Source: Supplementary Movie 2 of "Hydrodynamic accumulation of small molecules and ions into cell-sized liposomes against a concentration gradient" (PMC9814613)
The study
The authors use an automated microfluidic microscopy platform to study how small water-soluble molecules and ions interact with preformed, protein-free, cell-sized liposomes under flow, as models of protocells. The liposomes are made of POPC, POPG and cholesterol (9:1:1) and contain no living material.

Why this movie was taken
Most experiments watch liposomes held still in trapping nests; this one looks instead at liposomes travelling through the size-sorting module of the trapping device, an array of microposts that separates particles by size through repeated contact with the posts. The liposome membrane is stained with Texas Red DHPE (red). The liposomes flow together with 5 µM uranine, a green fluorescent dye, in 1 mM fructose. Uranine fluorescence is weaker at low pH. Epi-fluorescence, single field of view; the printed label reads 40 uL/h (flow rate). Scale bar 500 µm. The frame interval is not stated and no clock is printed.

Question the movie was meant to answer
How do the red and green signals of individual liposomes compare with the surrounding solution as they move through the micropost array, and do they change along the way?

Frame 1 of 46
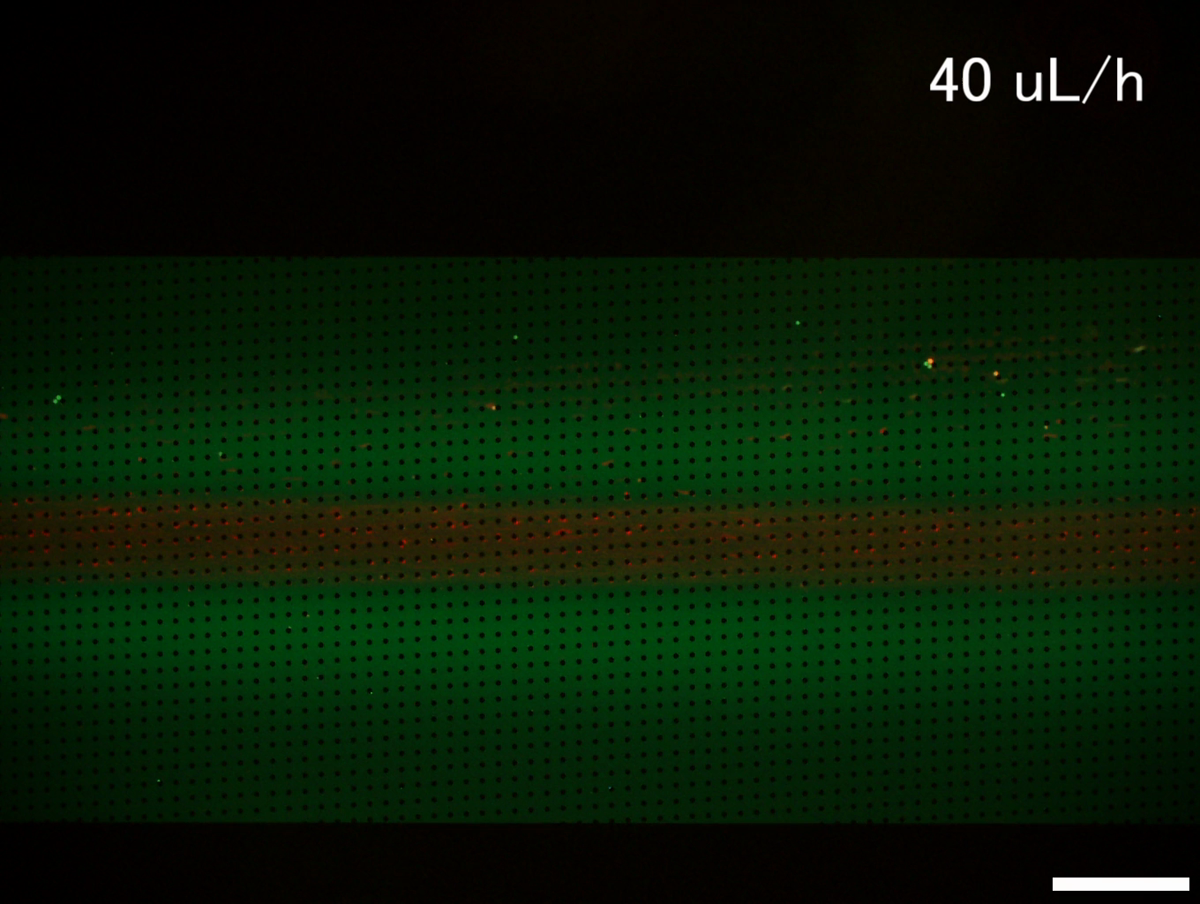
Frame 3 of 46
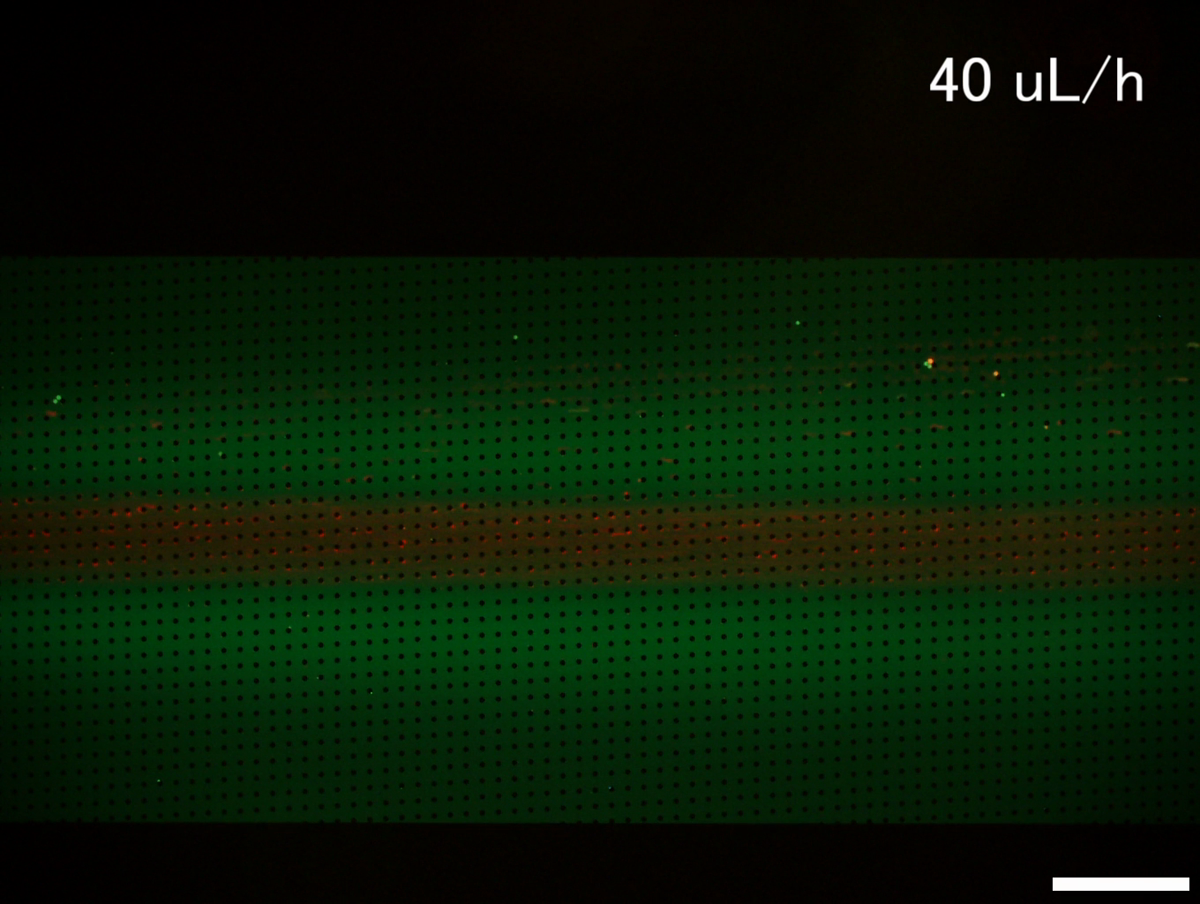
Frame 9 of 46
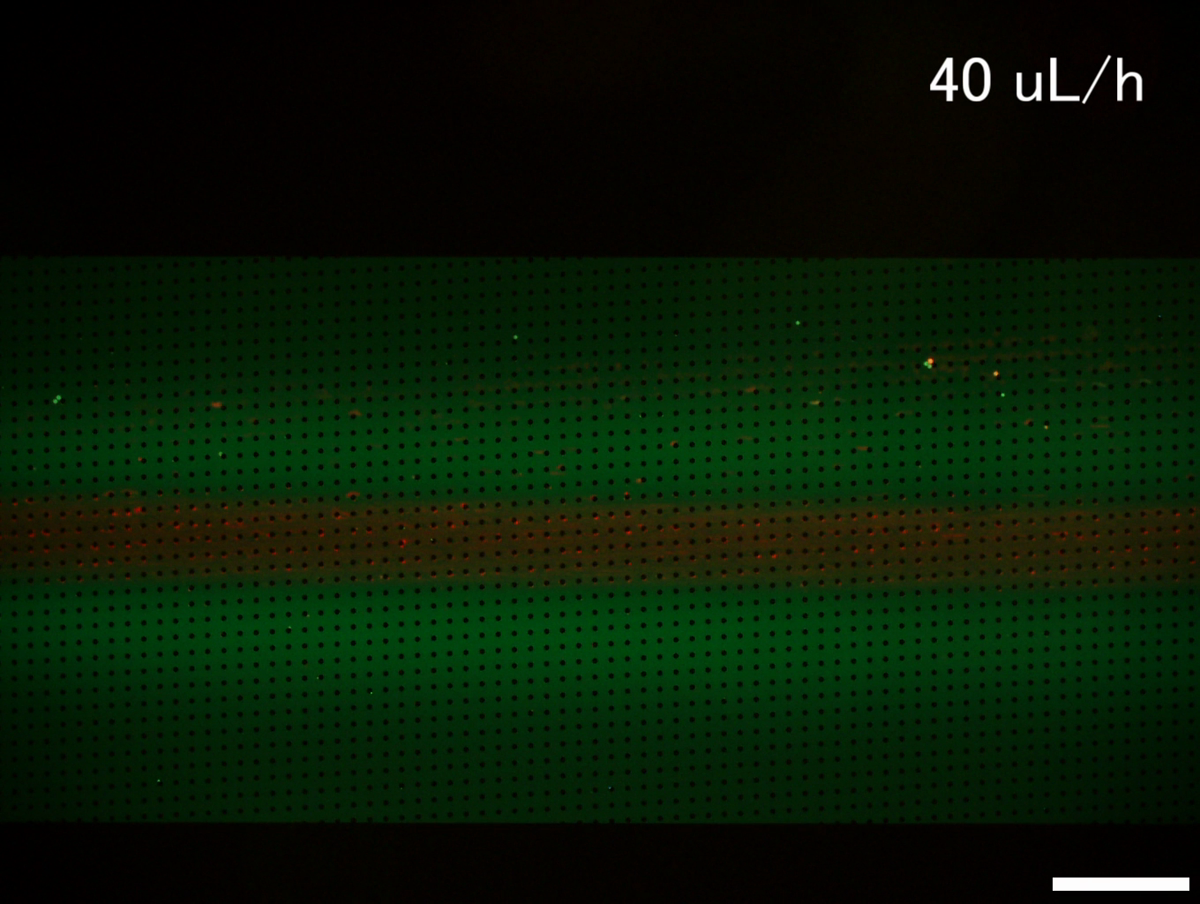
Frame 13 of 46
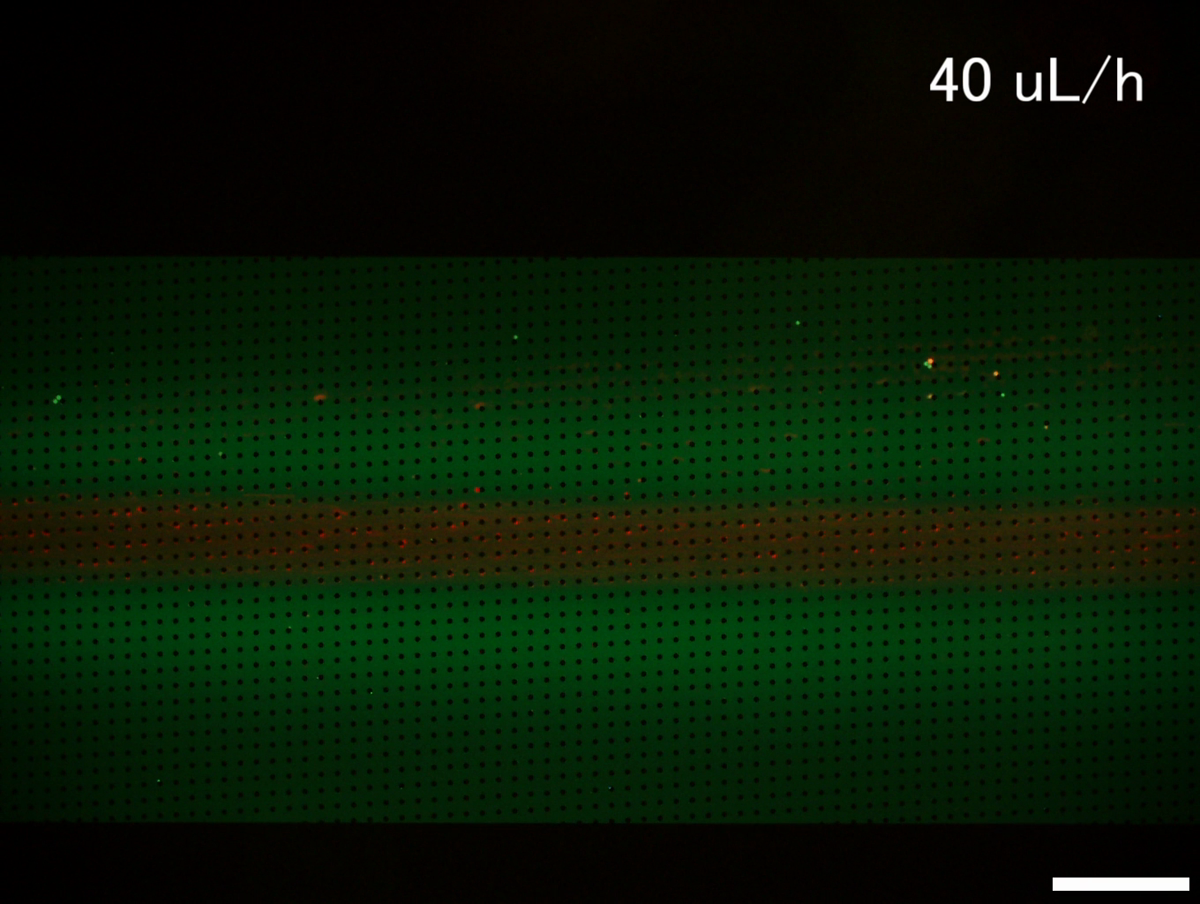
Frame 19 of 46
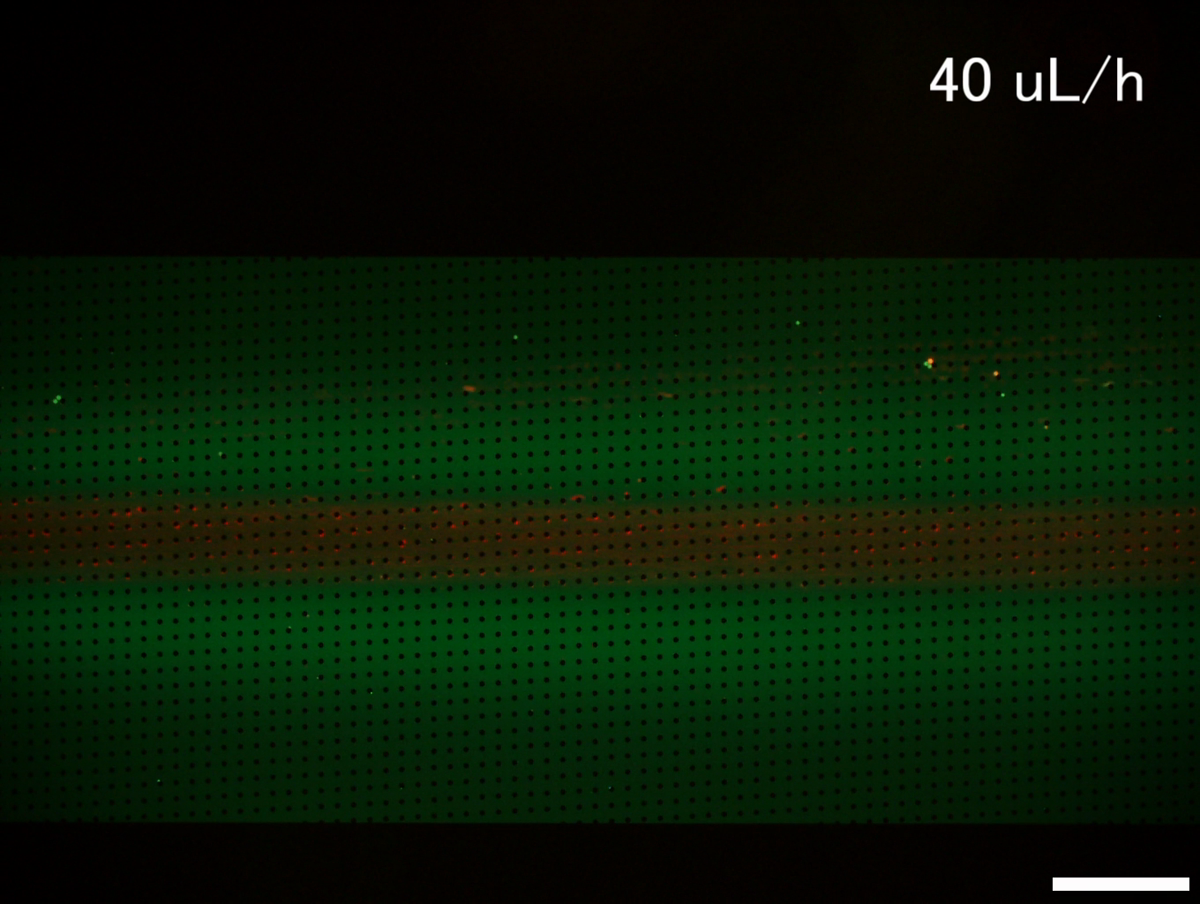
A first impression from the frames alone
A protein-free liposome accumulates uranine signal well beyond the level of its bath while travelling. Seen: the notes put this liposome's uranine close to the surrounding solution on entry, about 1.2 times it by frame 13, 1.5 by frame 24, 1.8 by frame 34 and roughly 2 or more by the end. Texas Red does not rise in parallel and the local solution is nearly constant over much of the path. Established: passive equilibration of an anionic dye across a membrane without transporters should stop near the bath level, and the POPG charge opposes binding. Inference: crossing parity and continuing upward points to retention, membrane or lumen binding, an internal pH above the bath, or a flow-driven effect. Epi-fluorescence also averages over solution above and below the liposome, so if the channel is deeper than the liposome, the true internal excess could be larger than the measured ratio.

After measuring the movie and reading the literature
Drifting liposome becomes greener than its surroundings
One protein-free lipid bubble (1 of 19 followed) bumping past tiny posts for about 15 seconds goes from as green as the surrounding dye solution to about twice as green, which is real but is the very bubble the authors plot in their paper.

What this movie cannot test comes first: it has no low-pH step, confocal section, stopped flow or unbumped control, so it cannot separate dye concentration from pH, lumen from membrane, or flow and contact from time spent in dye.

The observation itself holds, for one liposome. Its green is equal to the bath on entry (0.97), then 1.14 at frame 14, 1.53 at frame 24, 1.80 at frame 34 and 2.25 at frame 46. The result survives any reasonable bath reference (end 2.09-2.23). Absolute green doubles to about 70-76 by frame 30 and is then flat; the later ratio rise rests on treating the dimming bath as a flat field. Integrated excess climbs from 5.6 to 63.9 px2 against a null of 0.0 +/- 3.1. Texas Red rises early too, but is level from about frame 14 to 35 while green more than triples. Bleed-through and lamp drift are excluded.

It is not general. Of 19 freely moving tracks, 1 reaches 2x, 3 end above 1.25, 6 above 1.1 and 8 at or below the bath; 11 rise significantly, none falls significantly. Two liposomes already above the bath show no significant rise. A link between faster rise and the outer lane is weak and loses significance without this liposome; red brightness and speed show no relation. The two other movies show no liposomes in uranine.

The interpretation is partly supported. Passive entry need not stop at the bath level for a pH-sensitive weak acid. The paper's pH curve permits about 2.5-fold brightening, so a ratio of 2.1-2.25 alone is not proof of accumulation. Correcting for blur and for bath above and below, I infer a lumen brightness of about 4 to 16 times the bath for 20 to 12 um spheres, beyond that ceiling, if the object is a single spherical liposome and the display is linear. Ion trapping remains possible (my assumptions), although the paper still reports excess with the same buffer inside and out. Membrane or multilamellar binding cannot be excluded here, although confocal imaging of a trapped liposome shows dye in the lumen.

The finding is the paper's own. The text states it with this movie, and Fig. 4a-e plots the same liposome: positions match frames 7, 25 and 42, both intervals give 0.33 s per frame, and my profiles peak at 54, 72 and 95 against ~50, ~70 and ~90. The follow-up tests the reader proposes were largely done on trapped liposomes.

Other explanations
(1) More alkaline lumen brightens dye at equal concentration: ceiling ~2.5x; likely contributor, sole cause ~20%. (2) Weak-acid ion trapping: dispersion pH 6.52-7.07 (reported with the 0.5 uM runs) against bath 6.42; my estimate with assumed pKa 4.3/6.4 and neutral-form permeation gives 1.4-12x total dye, so passive entry need not stop at parity. Against: the lumen is unbuffered, and excess is still reported with Tris pH 7.87 inside and out. ~25% as main contributor; it overlaps with true excess. (3) Membrane binding, multilamellar or aggregated object: not excluded here; confocal of a trapped liposome shows dye in the lumen (Fig. 2). ~20%. (4) Illumination falloff: not the sole cause, since absolute green doubles; it shapes the rise after frame 34. (5) Texas Red bleed-through: excluded. (6) Passing the stuck cluster at x 930: not the cause, ratio already ~1.5 at x 600.

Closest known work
PMC9814613 (opened): the source paper; same movie, same liposome, same claim. Left over here: a full 45-frame time course with null, the count over 19 moving tracks, and a note that the apparent ratio alone is within the pH range. PMC6406578 (opened in passages): weak-acid uptake by vesicles where only the protonated form permeates and buffer capacity matters; carboxyfluorescein pK ~6.45; relevant to rival 2, no flow. PMC11189546 (opened in passages): calcein leaks out of giant vesicles over 24 h; opposite direction. PMC6976801 (not opened, abstract only): weak-acid permeation in vesicles.

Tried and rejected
Bleed-through, lamp drift, saturation, chance background, bath reference and aperture choice. Red/green centroid offset mostly under 1 px, larger only where early green excess is near noise. My earlier hint that size or brightness sets the rate was tested and dropped: slope against red rho 0.19, p 0.45; against speed rho 0.13, p 0.59. Against a general rise: one liposome already above the bath is flat to slightly falling (1.11->1.05, p 0.31), another starts at 1.45 and does not rise significantly (1.52, p 0.71), and the shed cluster piece stays at 2.33 with integrated excess falling 72->58. Frames 37-41 are noisy (+/-12). The jump at frame 23 near x 930 is a stuck cluster shedding its red part, not uptake.

